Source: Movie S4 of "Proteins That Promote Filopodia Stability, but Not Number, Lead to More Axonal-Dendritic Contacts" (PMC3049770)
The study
The authors film cultured hippocampal neurons from embryonic day 18/19 rats to ask how dendritic filopodia (thin, headless protrusions) take part in forming contacts with axons, and how expressing different proteins affects this.

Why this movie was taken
It belongs to the live imaging of axons and dendrites from differently labelled neurons. Separate cells were transfected with DsRed (red, used to show axons) or a green fluorescent construct (green, used to show dendrites and their protrusions). The panels are labelled only GFP and Red; the caption does not say whether the green cell expresses GFP alone, nor the culture age. The paper identifies a DsRed-labelled axonal growth cone and a dendrite in this movie. Left panel: green and red merged; right panel: the same field, green only. Single focal plane, 63x objective, 37°C, one image per minute; the printed clock runs from 0 to 57 min. No scale bar is visible.

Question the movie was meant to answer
How do the red axonal growth cone and the green dendrites, including any protrusions, behave relative to one another over about an hour?

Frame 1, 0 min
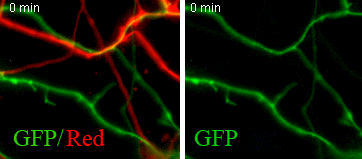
These are hippocampal neurons wiring up in culture, with DsRed filling some cells, including their axons, and a green construct marking dendrites of others, so the two sides of a prospective contact can be told apart. In such neurons, an axon advances by its growth cone, where actin polymerisation pushes out filopodia and lamellipodia, adhesion to the substrate or neighbouring neurites gives traction, and microtubules consolidate the path. Young dendrites send out their own actin-based filopodia, which typically extend and retract over minutes; a touch that adheres may be stabilised and later become a synapse. The movie asks which partner moves, and whether meeting changes either one.

At the start, the network is already dense. DsRed-filled neurites run along the upper dendrite, their signals overlapping over a long stretch, which fits adhesive fasciculation but cannot by itself prove membrane contact, still less a synapse. The irregular DsRed widenings there could include a growth cone, though one frame cannot show which structure is advancing. The lower dendrite bears short side protrusions, one hooked, and a longer process that ends short of a thin DsRed neurite. That process is probably a long filopodium or young branch; whether it is exploring or stable remains to be seen.

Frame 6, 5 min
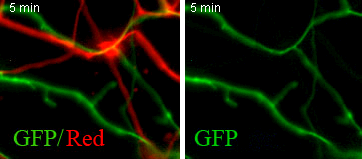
The axon is the moving partner here: a DsRed-filled mass shaped like a growth cone crawls along the upper dendrite to the point where the dendrite branches. At the start it was drawn out along the dendrite as one of the widenings; it fanned a broad lamella off to one side by 1 min, moved down the shaft while still spread, narrowed by 4 min and is now a compact mass over the fork. The stretch it left has lost DsRed, so much of the earlier overlap there was this mobile mass rather than a settled bundle. DsRed neurites continue on both sides of it, so it may be an axon's advancing tip or a growth-cone-like swelling travelling along an existing axon.

Such cycles of spreading and narrowing probably reflect actin-driven protrusion, followed by adhesion and forward transfer of cytoplasm. Following the shaft suggests the dendrite serves as an adhesive track, though the mass could also be following DsRed or unlabelled neurites.

The dendrite shafts hold their course, and the lower dendrite's long process keeps its length. No dendritic protrusion visibly reaches for the passing mass.

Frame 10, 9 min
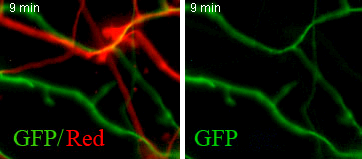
A second mass of DsRed-filled axonal cytoplasm is now coming down the same dendrite toward the fork. It bulges from the far upper stretch of the dendrite at 7 min, reaches the bend at 8 min, and by 9 min has spread a broad lobe just above the fork. The first mass meanwhile edges past the fork, pushes out a short lobe at 8 min, then shrinks.

A repeat arrival on the same route leaves two readings. Two growth cones could be following one track, but cultured hippocampal neurons are also known to carry growth-cone-like, actin-rich waves along their neurites toward the tip (PMC4805541). DsRed fills cytoplasm and cannot show actin, and DsRed neurites continue on both sides, hiding any tip.

The dendrite keeps its course and branch point as the masses pass. The lower dendrite's long process neither lengthens nor retracts appreciably, so it still looks like a stable branch rather than a searching filopodium.

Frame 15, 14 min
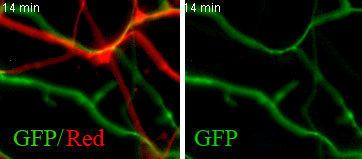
The DsRed-labelled axonal material keeps arriving in pulses along the dendrite. The second mass draws its lobe into a point at 10 min, as a lamella does when it pulls back toward its attachment, and by 11 min it has merged with what remained at the fork. The merged mass slims by 13 min, then pushes a blunt lobe from the other side of the dendrite at 14 min. Behind it, a third swelling thickens the far upper stretch from 11 min and has gathered at the bend by 14 min.

Three swellings on one route favour growth-cone-like waves along existing axons over a lone advancing tip. In young hippocampal neurites, however, such waves come only about one to three times an hour (PMC4805541, PMC5741660), so several bundled axons or successive growth cones remain possible.

The dendrite keeps its course and fork. The lower dendrite's long process holds its length, although a brighter GFP patch changes place along it from minute to minute. The hooked protrusion dims while the shaft beside it does not, so it probably tilts or moves out of the focal plane; no dendritic protrusion visibly reaches toward the masses.

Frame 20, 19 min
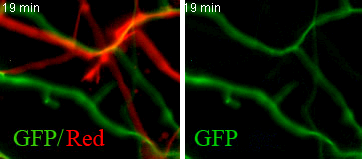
The axon now leaves its dendritic track and sends a true growth cone into open ground, toward the lower dendrite. The lobe at the fork grows fingers by 15 min, pulls back somewhat and fans out at 17 min, lengthens again at 18 min, and by 19 min carries a splayed, fingered tip on a narrow neck. The fingers are probably filopodia that extend, test the substrate and retract; the neck suggests that cytoplasm has moved forward and the shaft behind is consolidating.

A free tip revises the earlier leaning toward waves alone: a leading cone may have steered off the dendrite, or arriving pulses may have fed a new collateral branch, as growth-cone-like waves do in other hippocampal axons. Another pulse spreads at the bend at 18 min and is nearing the fork at 19 min.

A gap still separates the cone from the lower dendrite. The hooked protrusion's elbow brightens sharply at 18-19 min while the nearby shaft does not, so the protrusion itself is probably tilting or swelling, not just changing with focus. Neither it nor the long process reaches toward the cone.

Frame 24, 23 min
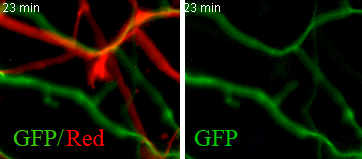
The growth cone is now searching the gap between the two dendrites, turning toward the lower one without settling there. It fans at 20 min, contracts into a club at 21 min, and by 22 min sends a tapering point toward the angle between the lower dendrite and its long process. By 23 min that point has pulled back, and the cone is broader, closer to the fork and fingered again, partly facing the long process. The reach and withdrawal probably reflect leading-edge actin assembly outpaced by retrograde flow and myosin pull where adhesion is weak. A narrow gap still seems to remain, so a repulsive touch is not shown, though a fine filopodium could go unseen.

The pulse at the bend drains toward the fork by 22 min as the cone's body enlarges, which supports pulses supplying cytoplasm to this branch. Another swelling gathers upstream.

The lower dendrite's long process neither lengthens nor bends to meet the cone, so the axon is still doing the exploring.

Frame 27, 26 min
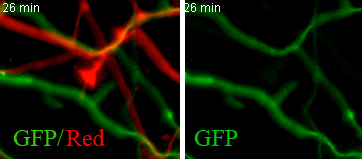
The axon makes its first apparent touch on the lower dendrite, and the axon does the reaching. The cone trims to one slender finger at 24 min, its body slides forward into a spindle at 25 min, and by 26 min it has spread into a triangle on a drawn-out neck. From its front a thin filopodium crosses the remaining gap, its tip overlapping the dendrite shaft near the base of the long process. Bundled actin polymerising at the filopodium's tip probably drives this reach, with cytoplasm following. Overlap in one plane suggests contact but cannot prove adhesion, let alone a synapse; whether the filopodium persists or pulls back will be informative.

A brief thickening at the fork at 24 min is gone as the cone advances, consistent with continued feeding from behind, and a new swelling bulges at the bend by 26 min.

The long process does not lengthen toward the cone. The hooked protrusion's free end extends somewhat sideways, so it is probably motile, but not toward the axon.

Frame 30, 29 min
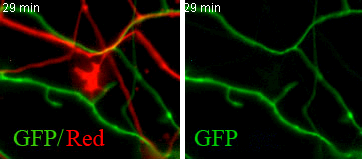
The axon follows its first touch by bringing the body of its growth cone up to the dendrite. At 27 min the cone moves forward behind the filopodium, and by 28 min its front fills the angle between the lower dendrite and the long process, with a tip overlapping the shaft close to that process's base. Advance along the line of a touch, instead of collapse, suggests adhesion, with the clutch between actin and membrane receptors letting traction pull cytoplasm forward. The overlap shifts along the shaft, so this is probably still sampling.

By 29 min the dense front is blunter and seems to stop just short of the shaft, while faint DsRed signal overlaps the middle of the long process and lobes spread at the rear. Sharper focus makes all neurites look thinner, so detachment is uncertain.

The swelling at the bend disperses by 27 min as the cone enlarges, and the neck is thin by 29 min. The long process keeps its length. The hooked protrusion shortens by 28 min, before the focus changes, and reaches out again at 29 min; it is therefore motile although no DsRed axon touches it.

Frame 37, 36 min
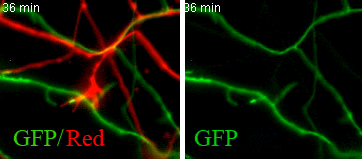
The dendrite now answers: new GFP-filled protrusions grow from the lower shaft beside the growth cone, almost exactly where a filopodium first overlapped it at 26 min. The axon moves first, its front overlapping the shaft again at 30 min, so any detachment at 29 min was brief. At 31 min the shaft bulges on both faces, and by 32 min a short finger points toward the cone, staying until 34 min. The far face then takes over: its projection lengthens through 35 min and by 36 min has a bright end on a faint stalk, lying along an axonal filopodium. The much brighter cone body barely registers in the GFP channel, so DsRed bleed-through is unlikely.

Contact may have triggered local actin assembly in the dendrite, or axonal filopodia may have adhered to its membrane and drawn it out; their shared course leaves both possible. Neighbouring shaft stays smooth, which fits a local response. Yet the hooked protrusion, free of DsRed, also reaches out at 30 min and shortens by 34 min, so dendritic motility does not need this axon.

A swelling at the fork at 32-33 min precedes a broader cone rear at 34 min. The cone then withdraws its rear lobes, gathers its body onto the shaft and sends several filopodia across, leaving a thin neck. This looks like firmer adhesion, though not yet a synapse. The long process keeps its length.

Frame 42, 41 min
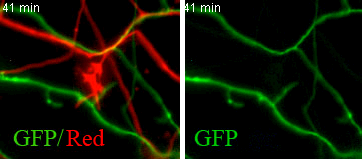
The contact proves dynamic on both sides: the axon runs briefly along the dendrite and then pulls back, and the new dendritic protrusion comes and goes. The GFP-filled protrusion shortens at 37 min and is a thick stub at 38 min, extends again as a finger at 39 min, longer than before and in a new direction, then shrinks to a small bump by 41 min. At 39 min no DsRed filopodium lies along the finger, so the dendrite's own actin probably pushes it out; this weakens the idea that axonal filopodia simply drew it out.

The cone sends a process along the shaft beyond the long process's base from 37 min. It lengthens through 38 min while a swelling occupies the axon's neck, and it carries a lobed tip at 39 min as that swelling disappears, consistent with pulsed delivery of cytoplasm. By 40 min the lobe has gone, leaving a thin process that retreats by 41 min, and the cone's mass spreads back in the gap, perhaps joined by a new pulse. Filopodia still cross the shaft at 41 min, so apparent contact persists, but my earlier reading of firmer adhesion was premature. The long process keeps its length.

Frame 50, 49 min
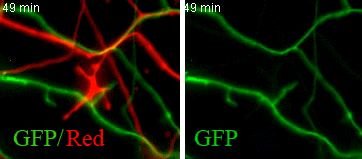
The axon re-engages the dendrite and begins to extend past it. The growth cone's body slides back onto the shaft by 44 min, sends a tip along it at 45-48 min, and pushes a long, thin filopodium across it at 46 min. This shortens at 47 min, several short fingers stand there at 48 min, and by 49 min one thick process reaches well beyond the dendrite, while the tip along the shaft is gone. The process's thickness suggests that cytoplasm has followed a filopodial path, perhaps with microtubules, which DsRed cannot show. Other branches overlap and cross the long process, so the cone straddles this dendritic branch point while a rear lobe persists. It is probably still choosing among adhesive routes.

The dendrite responds in short bouts, on either face of the same stretch of shaft. At 42 min a GFP-filled finger projects toward the cone along an axonal filopodium, but it is gone by 43 min. A smaller bump faces the cone at 45 min, a stub stands on the far face at 47 min, and the shaft is nearly smooth by 49 min, so continued axonal overlap has not stabilised a protrusion there. The hooked protrusion, away from the DsRed axon, also lengthens at 44 min and shortens by 45 min. The long process keeps its length; its brightening at 48 min does not last.

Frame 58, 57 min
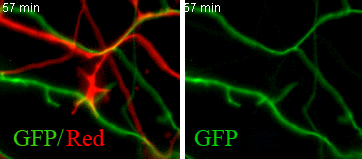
The growth cone stays over the lower dendrite while its farthest probes extend and withdraw in turn. The process beyond the shaft thins as it lengthens to its maximum at 51 min, is mostly gone at 53 min, regrows as a long, thin filopodium by 55 min and is short again at 56 min. A side filopodium reaches a thin DsRed neurite at 50-52 min and shortens at 53 min. Retrograde actin flow probably wins where adhesion is weak, so microtubules had probably not stabilised the long process. A DsRed tip spreads again along the shaft past the long process's base from 51 min and is still there at 57 min, perhaps the better-held route, though earlier tips there withdrew.

A swelling at the far bend at 53 min spreads outward along the upper dendrite by 54-56 min, away from the fork, so it does not visibly feed the cone.

The dendrite again protrudes at the contact: slight bumps at 50-51 min, a small one facing the cone at 55 min, and at 57 min a distinct GFP-filled finger on the far face beside an axonal process. However, the hooked protrusion, free of DsRed, also lengthens at 53 min, so contact with this axon is not required for dendritic outgrowth. The long process keeps its length. Over the hour, the axon did most of the seeking, and no synapse is demonstrated.

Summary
An axon explores by pulsing cytoplasm into a motile growth cone, while dendrites offer adhesive tracks and intermittently extend protrusions. From 0 to 14 min, successive DsRed-filled swellings travelled down the upper dendrite to its fork, where a lobe emerged. By 19 min this lobe had become a fingered growth cone in open ground. The cone searched the gap, and at 26 min a filopodium overlapped the lower dendrite, the first apparent touch. The cone's body followed by 28 min. From 31 min GFP-filled protrusions grew from almost the same spot: first a short finger toward the cone (32-34 min), then one from the far face, distinct at 36 min. It shortened, regrew at 39 min and was a small bump by 41 min; brief fingers and bumps followed on either face. The cone pulled back around 40 min, returned by 44 min and extended past the dendrite at 49 min. Those far probes peaked at 51 min, withdrew by 53 min, and one regrew at 55 min and shortened again. At 57 min the cone still overlapped the shaft, beside a new dendritic finger. Actin assembly, retrograde flow and variable adhesion probably drive these cycles.

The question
The movie answers this partly. It clearly shows the axonal growth cone doing most of the approaching: it leaves the upper dendrite (14-19 min), touches the lower one (26 min) and stays near or over it until 57 min. No dendritic protrusion visibly reached for the cone before contact, and the pre-existing long process kept its length. After contact, the dendrite produced short-lived protrusions at the site (clearest at 32-36, 39, 42 and 57 min; smaller at 45, 47 and 55 min), some pointing toward the cone and some lying along axonal filopodia. One encounter cannot show that contact caused them, and blur before 29 min could have hidden short ones. A single focal plane cannot prove membrane contact, and without synaptic markers no synapse is demonstrated. The construct's effect cannot be judged without a matched comparison.

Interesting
1. The dendrite repeatedly protrudes from the stretch first touched at 26 min, while neighbouring shaft stays smooth. Contact may create a local actin hotspot; moderately likely, but one site is little evidence, and a faint bulge was already there at 0 min. The hooked protrusion extends and shortens with no DsRed axon on it (25-34, 44, 53 min), and other hippocampal dendrites protrude filopodia repeatedly without axons (PMC3788765), so motility itself needs no such contact. Test: compare protrusion rates at touched and untouched sites, with an actin reporter.

2. DsRed swellings repeatedly travel toward the fork, some as the cone enlarges. They may be growth-cone-like waves supplying a branch; movement is clear, supply is not. The last swelling (53 min) moved away from the fork, and published work disagrees on whether such waves promote outgrowth (PMC4805541) or do not (PMC5741660). Test: photoactivate cytoplasm in one swelling and image actin and microtubules.

3. The cone straddles the base of the long process, which keeps its length. Branch bases may be adhesive; this is speculative. Test: map many encounters and perturb adhesion molecules.

